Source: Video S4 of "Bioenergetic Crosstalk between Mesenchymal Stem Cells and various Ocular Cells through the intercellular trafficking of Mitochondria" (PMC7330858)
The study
The authors coculture human mesenchymal stem cells (MSCs) with eye cells, including human corneal endothelial cells (CECs), a photoreceptor line and a retinal pigment epithelium line. They study mitochondria passing between cells, and what becomes of MSC mitochondria inside the recipient cells.

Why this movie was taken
It is part of the work on the fate of MSC-derived mitochondria in recipient cells. It is a single-panel live time-lapse of cultured cells, with fluorescence laid over a grey transmitted-light image. Green: mitochondria that came from MSCs, tagged with Mito-COX8-GFP. Magenta: lysosomes of the recipient (host) cells, tagged with a red lysosome marker. Blue: CellTrace violet, a cytoplasmic dye marking the recipient CECs. The words and white arrowhead are added labels. The frame label and the supplement say CECs; the main text near its mention of this video also refers to 661W photoreceptor cells. No drug treatment is stated for this movie. Frame interval and total duration are not given, and no clock is printed. Scale bar 20 µm.

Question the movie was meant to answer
Where are the donor mitochondria and the host lysosomes within the recipient cells, and how does each move over time?

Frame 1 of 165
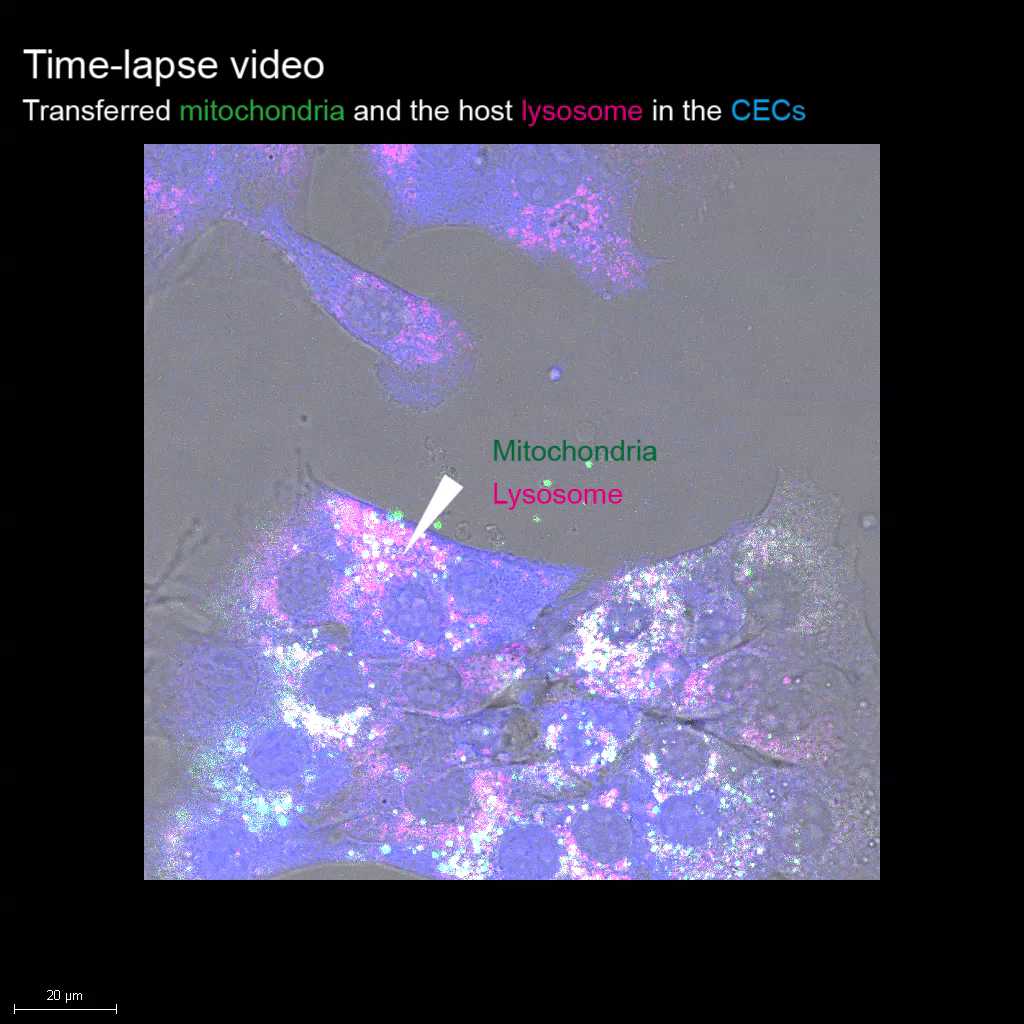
The corneal endothelial cells, identified by CellTrace in their cytoplasm, have been cultured with mesenchymal stem cells whose mitochondria carry COX8-targeted GFP. In other systems, donor mitochondria reach recipients through tunnelling nanotubes, vesicles or engulfment of released material. Once inside, they may persist, fuse with the host network or be delivered to lysosomes, the acidic degradative organelles that motors carry along microtubules and that usually gather near the nucleus. The movie asks whether the two organelles travel separately or together.

Transfer has evidently already occurred, but unevenly. Many cells in the crowded group hold dense GFP puncta beside or around their nuclei, intermingled with host lysosomes. The marked cell at the group's free edge is packed with lysosomes, and many of its GFP spots coincide with them. That fits donor mitochondria being held in or against lysosomes, though bright, saturated overlap in one still image cannot separate enclosure from close packing. The elongated cell and its neighbours across the gap have scattered lysosomes and almost no GFP, so they have probably received little. A few GFP particles lie outside the cells along the free edge, possibly released mitochondria or donor debris. Weakly CellTrace-labelled cells in the group could be dim recipients or donors.

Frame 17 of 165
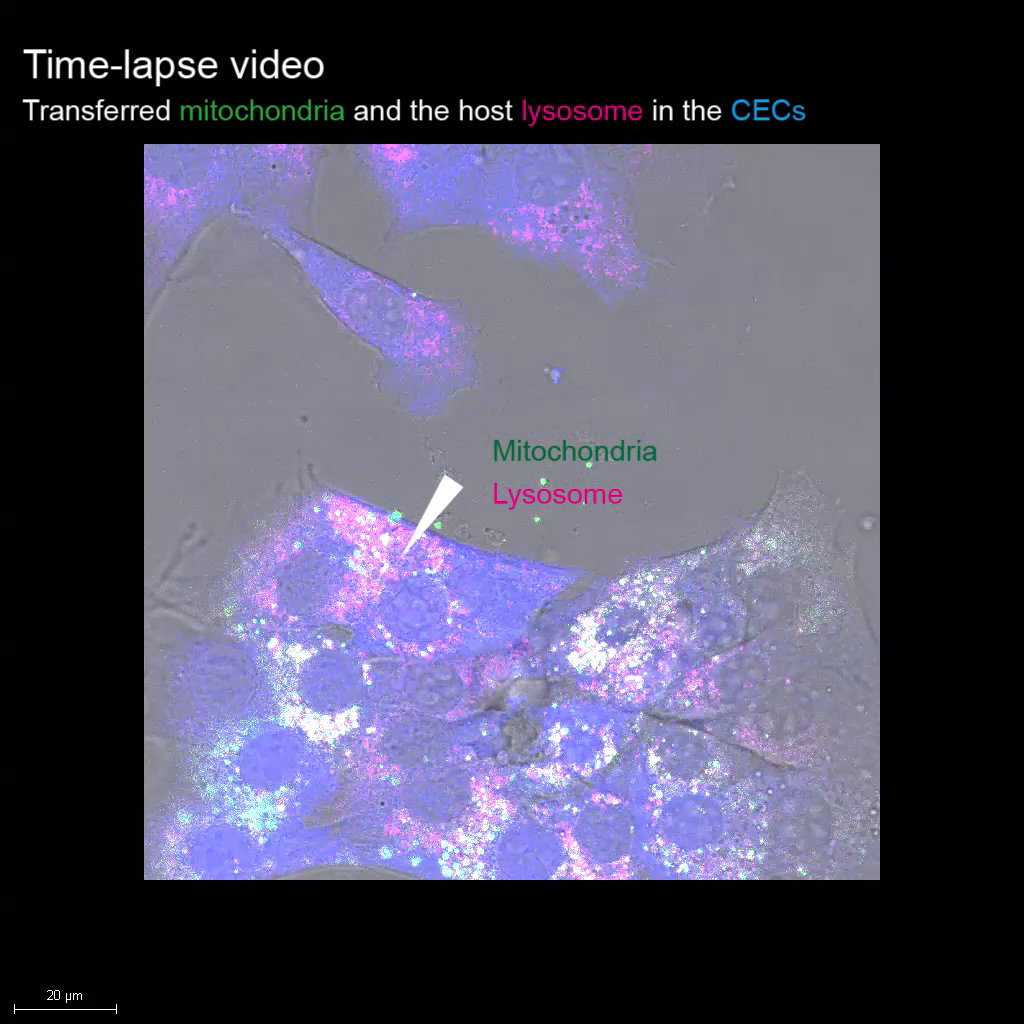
The recipient cells hold most donor mitochondria and lysosomes near their nuclei, but one particle makes a clear directed run. In the elongated cell across the gap, a lone GFP spot that also carries lysosome signal sits on the nuclear rim for about ten frames. It then travels roughly 10 µm along the cell edge within about five frames and stops beside the lysosome-rich broad end. A pause followed by a long, nearly straight run is what microtubule motors would produce, and it shows that this cell has received a little donor material. The shared signal suggests that mitochondrion and lysosome move as one unit, either one enclosing the other or the two tethered.

In the marked cell, puncta along the nuclear rim regroup, yet the main lysosome cluster stays between the nucleus and the free edge, and most of the broad cytoplasm on the other side remains nearly empty. The heavily loaded neighbour keeps its dense mixed cluster. Within these crowded clusters single pairs cannot be followed, and motor runs or jostling could both explain the shuffling. GFP particles outside the cells barely move, so it is not stage drift. The elongated cell's broad end spreads slightly, and its neighbours begin to narrow the opening between them.

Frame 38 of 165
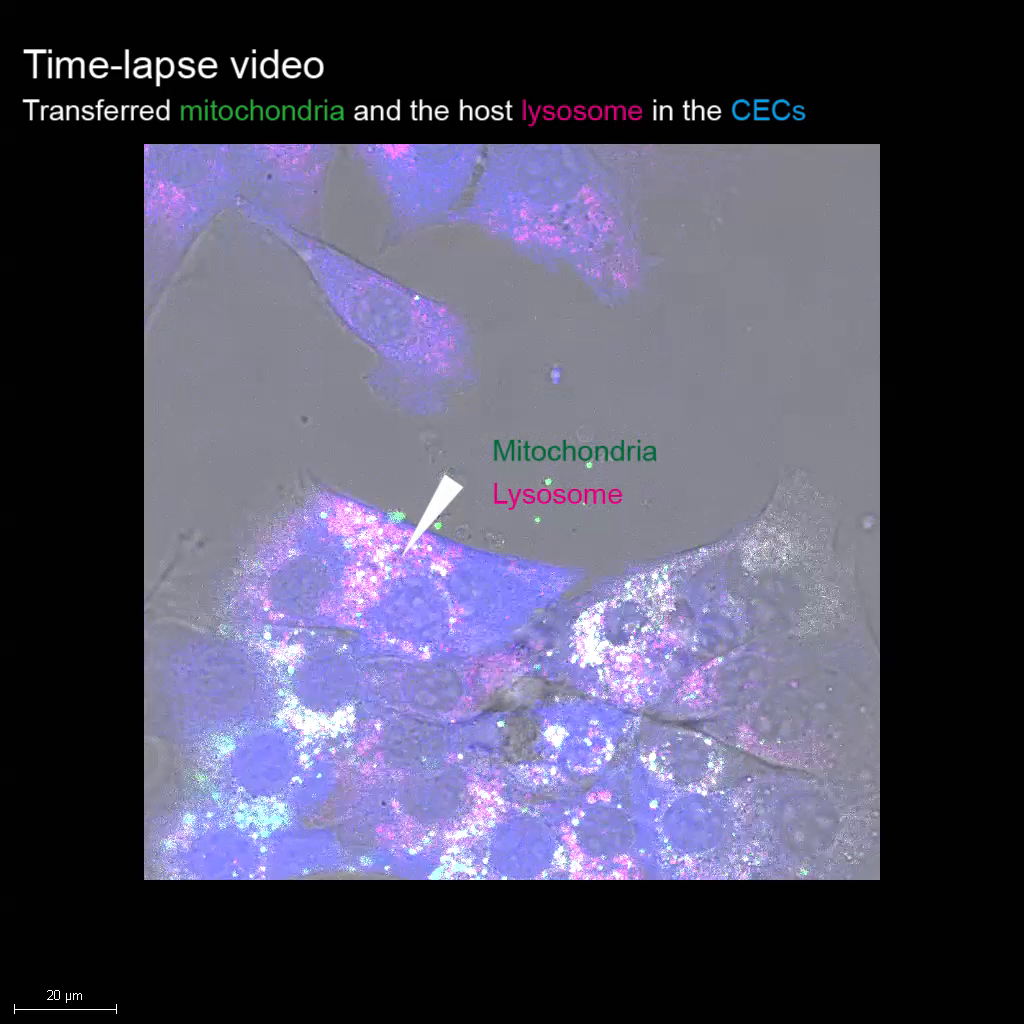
The small recipient cell beside the dark debris is gathering part of its mixed cargo on one side of its nucleus. Puncta on the debris-facing side join into a compact cluster that persists over successive frames, while a thinner arc of cargo remains on the opposite nuclear rim. The GFP and lysosome signals collect there together. Dynein-driven transport toward the microtubule-organising centre could do this, perhaps with clustering or fusion of lysosomes, though nuclear rotation or a cell-shape change could contribute. The heavily loaded neighbour keeps the crescent it already had around its nucleus, with little overall change.

The marked cell keeps its main lysosome-rich pool, while the mixed puncta along the far side of its nucleus thin out, by movement or by leaving focus. Its broad cytoplasm still receives little cargo. In the elongated cell, the donor-positive particle stays beside the lysosome-rich end, so its run was followed by a lasting stop. The neighbours across the gap keep narrowing the opening between them at a steady pace. Shared relocation favours physical association of the two organelles, but saturated overlap cannot show enclosure, and nothing here demonstrates degradation of the donor mitochondria.

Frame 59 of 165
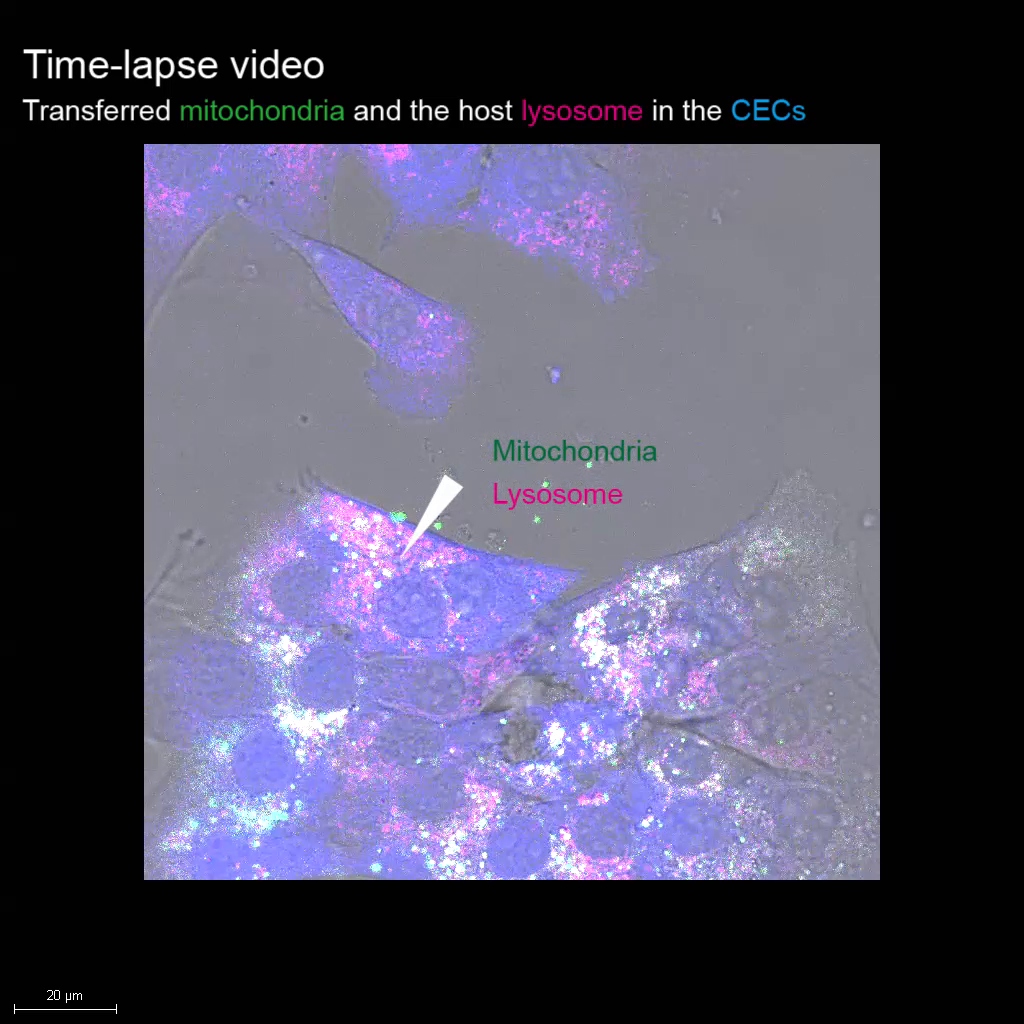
The recipient cells now hold their donor mitochondria and lysosomes in lasting perinuclear pools while the contents keep reshuffling. In the small cell beside the debris, the mixed cluster loosens and tightens again, so the gathering noted earlier is reversible, as expected if opposing microtubule motors, or shape changes, keep it loosely assembled. The heavily loaded neighbour keeps GFP and lysosome signal heaped around its nucleus, with a lysosome-dominated patch just below. The two organelles therefore share much space but are not uniformly mixed, though that patch may belong to an adjoining cell.

The thinning I described in the marked cell did not progress along the whole far nuclear edge, where a string of puncta remains. A faint rounded outline beyond it hints at a second nucleus, which could confine organelles to the cleft.

Across the gap, the elongated cell's tail shortens and its nucleus shifts 1 to 2 µm toward the broad end, while extracellular GFP particles stay put. Its lysosome patch does not advance, so the nucleus closes on it, more like rear retraction than movement of the whole cell. Late in the interval the donor-positive particle steps inward from the cell edge toward the nucleus. The opening among its neighbours keeps shrinking.

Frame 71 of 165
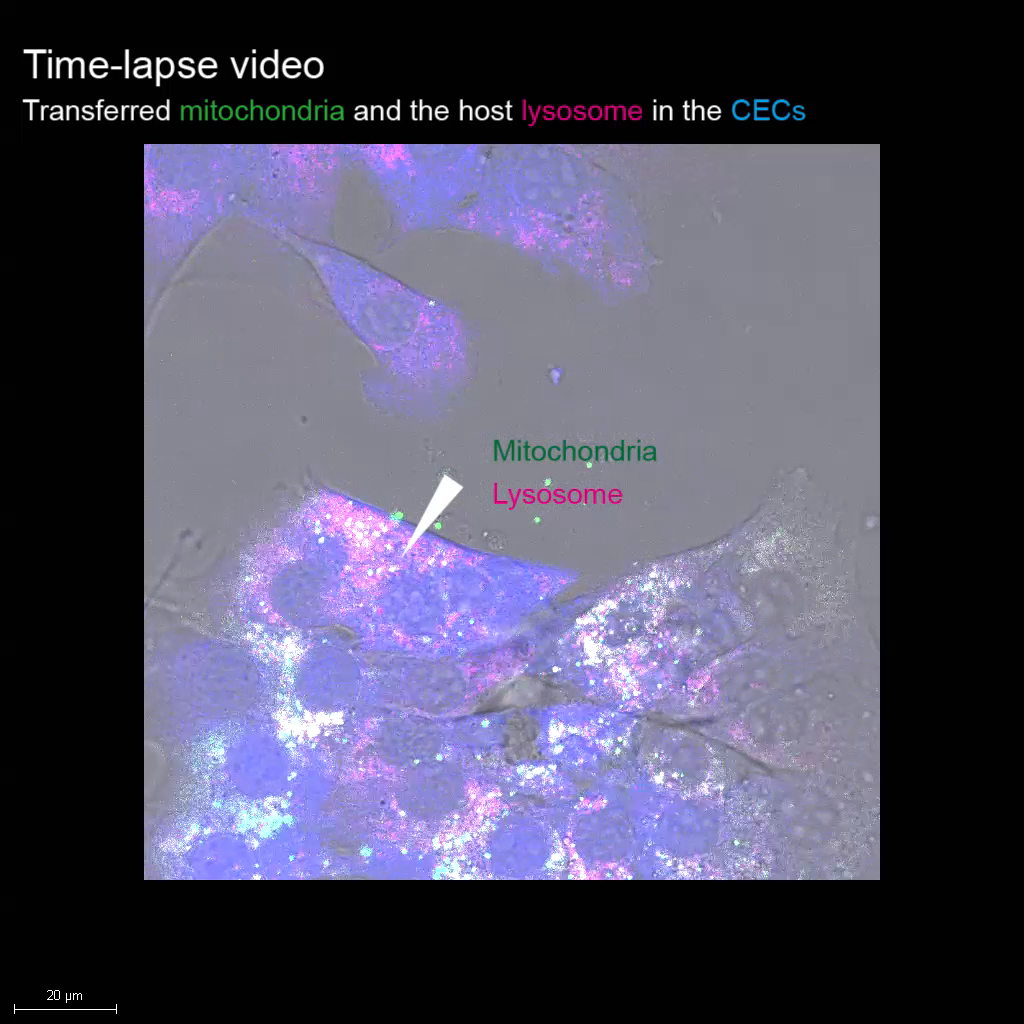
The heavily loaded recipient cell shows a looser perinuclear crescent, as the solid mass breaks into separate GFP and lysosome puncta, and the bright arc in the small ringed cell below it thins. Outward kinesin runs briefly outweighing dynein pull could do this. Both signals dim a little across the whole group at the same time, however, so a small focus shift probably contributes, and I would not read this as degradation of donor mitochondria.

In the marked cell, the string of puncta on the far nuclear edge fades. The second rounded outline beyond it is now clearer, supporting two nuclei with organelles lodged in the cleft. The lysosome-rich pool toward the free edge stays put.

Across the gap, the elongated cell's lobe fills with cytoplasm on the side reaching back along one flank, and lysosomes thin out beside the nucleus as some lie further into the broad end. The nucleus holds the position it had shifted to, while the tail keeps shortening. The donor-positive particle returns from beside the nucleus to the cell edge, so its inward step was brief. This is probably lateral protrusion with rear retraction, since the leading margin itself hardly advances.

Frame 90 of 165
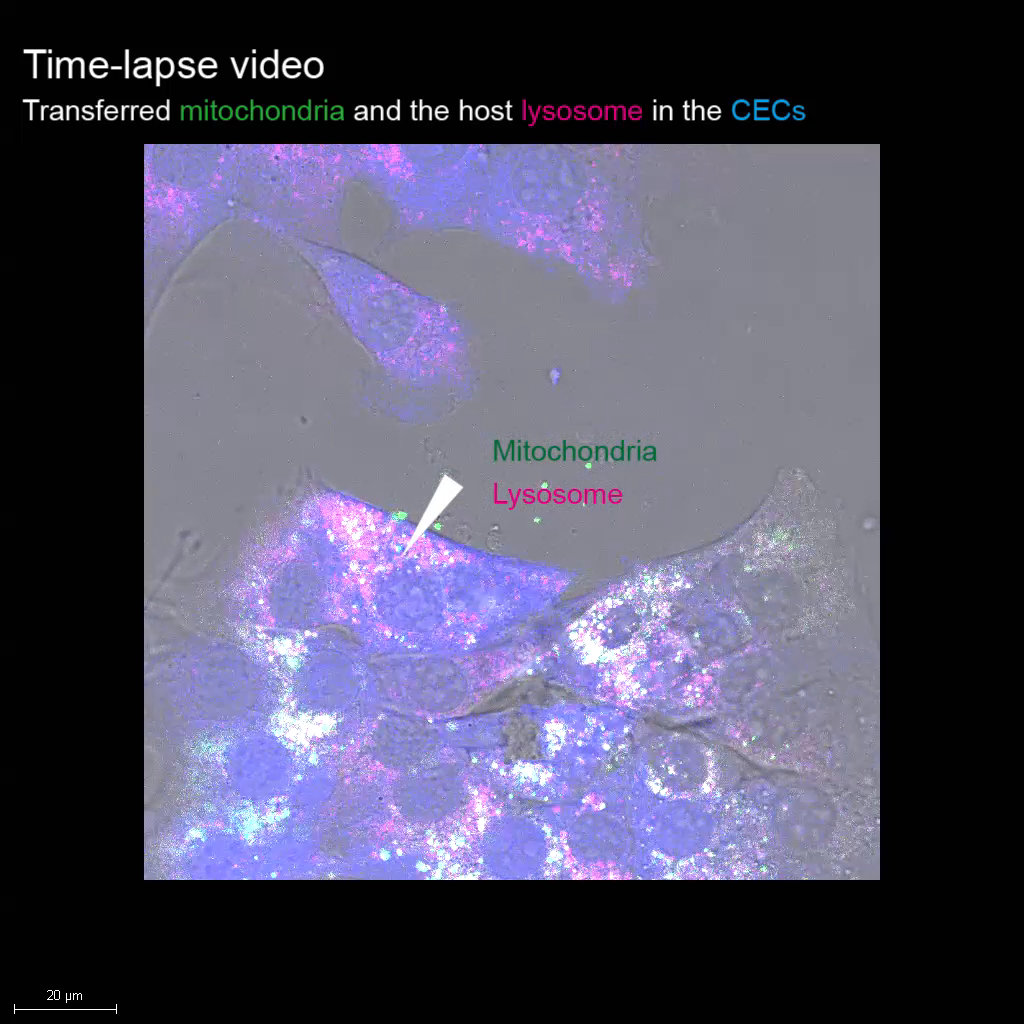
The heavily loaded recipient cell draws its cargo back into a dense crescent. Donor mitochondria and lysosomes that had separated into puncta close up around the nucleus early in this interval and stay packed, while the lysosome-rich patch below persists. In the ringed cell beneath it, a mixed arc thickens along the nuclear rim, and the small cell beside the debris builds a second mixed clump below its first. This recovery argues that the earlier loosening was reversible redistribution or a focus change, not loss of donor mitochondria. Renewed dynein-driven inward transport is a plausible cause. The two signals regroup together, consistent with association, but enclosure in lysosomes remains unresolved.

The marked cell still keeps its main lysosome-rich pool between the nuclei and the free edge. A small group of lysosomes has also begun to collect at the pointed far corner of its broad cytoplasm, so not all of its lysosomes are held near the nuclei.

Across the gap, the elongated cell's lobe holds less CellTrace-labelled cytoplasm, but its edge stays extended, so it has flattened rather than withdrawn. The cell's tail keeps shortening. Its neighbours spread further into the small opening between them, probably by lamellipodial extension.

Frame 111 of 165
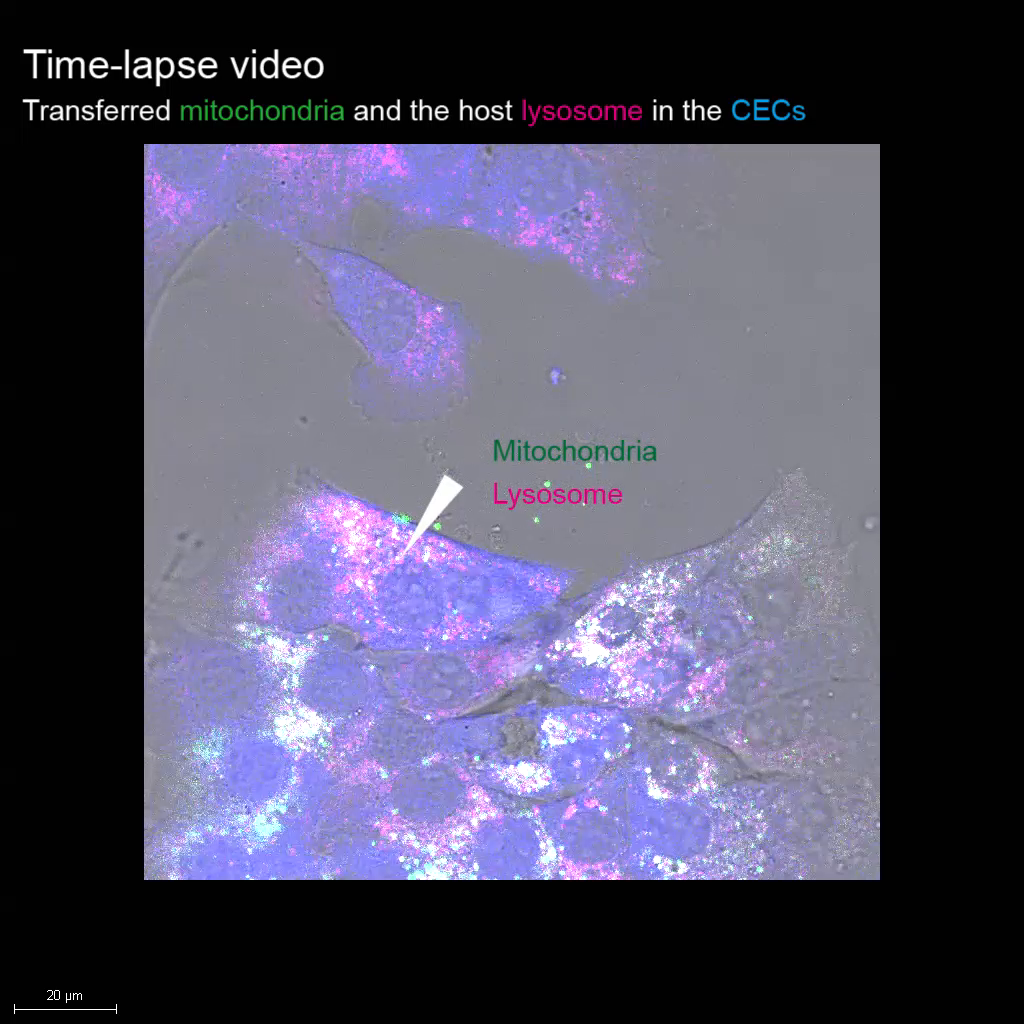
The marked recipient cell now places some lysosomes well away from its nuclei. The patch at the pointed corner of its broad cytoplasm grows over successive frames and becomes the densest outlying group in the cell, with little GFP in it. Kinesin-driven outward transport probably supplies it, so peripheral delivery happens here alongside the large perinuclear pool, and mainly for lysosomes without much donor cargo. That pool also extends somewhat down one flank of the nuclei.

In the small cell beside the debris, mixed cargo settles into two dense clumps on the debris-facing side of the nucleus as the cell outline becomes rounder. Cell-shape change may therefore help motors pack it. The ringed cell's cargo becomes concentrated along one arc of its nucleus. In these crowded cells GFP and lysosome signals still regroup together, without resolving enclosure.

Across the gap, the elongated cell keeps a thin, rounded lobe extended from its broad end, clearly outlined and reaching back along one flank. Few lysosomes enter it, as expected of a thin, actin-driven lamella. The neighbouring cells have closed most of the small opening between them, at a fairly even pace, which supports the spreading suggested earlier.

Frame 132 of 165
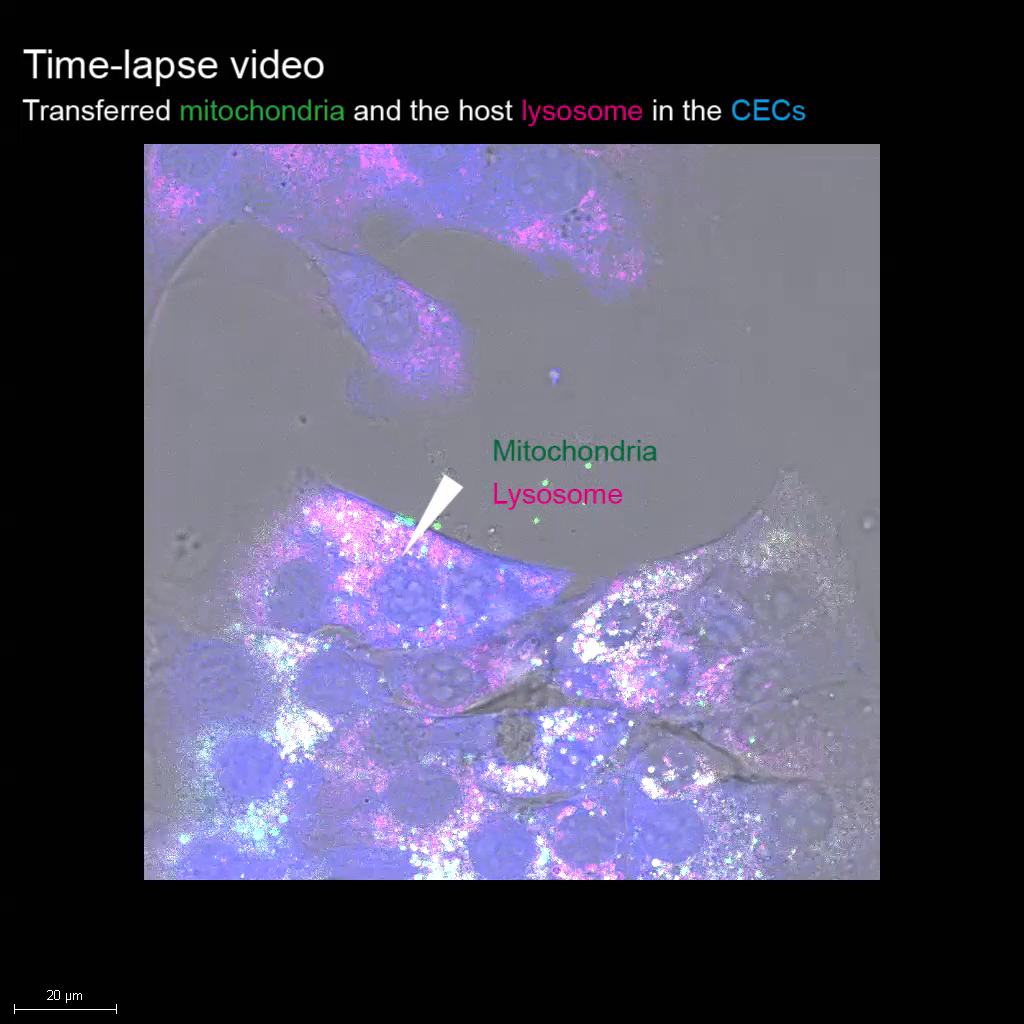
The recipient cells keep most donor mitochondria and lysosomes in perinuclear pools, with some packing tighter. In the ringed cell, mixed puncta gather into a solid clump on one side of the nucleus, strengthening the one-sided bias noted earlier. The heavily loaded neighbour's cargo hugs its nucleus, while the small cell beside the debris keeps its two clumps, the lower one denser than before. Sustained dynein-driven inward transport would fit, though nuclear rotation or shape change could contribute. GFP and lysosome signals again move as mixed groups, and GFP shows no clear loss in this interval that would indicate degradation.

In the marked cell, a line of puncta now lies in the cleft between the two nuclei, so that site can refill after thinning, or return to focus. Its lysosome-rich pool remains on the free-edge side, and the smaller lysosome patch persists at its far corner.

Across the gap, the elongated cell's lobe thins further without retracting. A faint rounded edge still spans the broad end, while CellTrace-labelled cytoplasm is concentrated in a small patch at the flank. Its lysosomes stay beside the nucleus, outside this thin lamella. Neighbours nearly fill the small opening with thin cytoplasm.

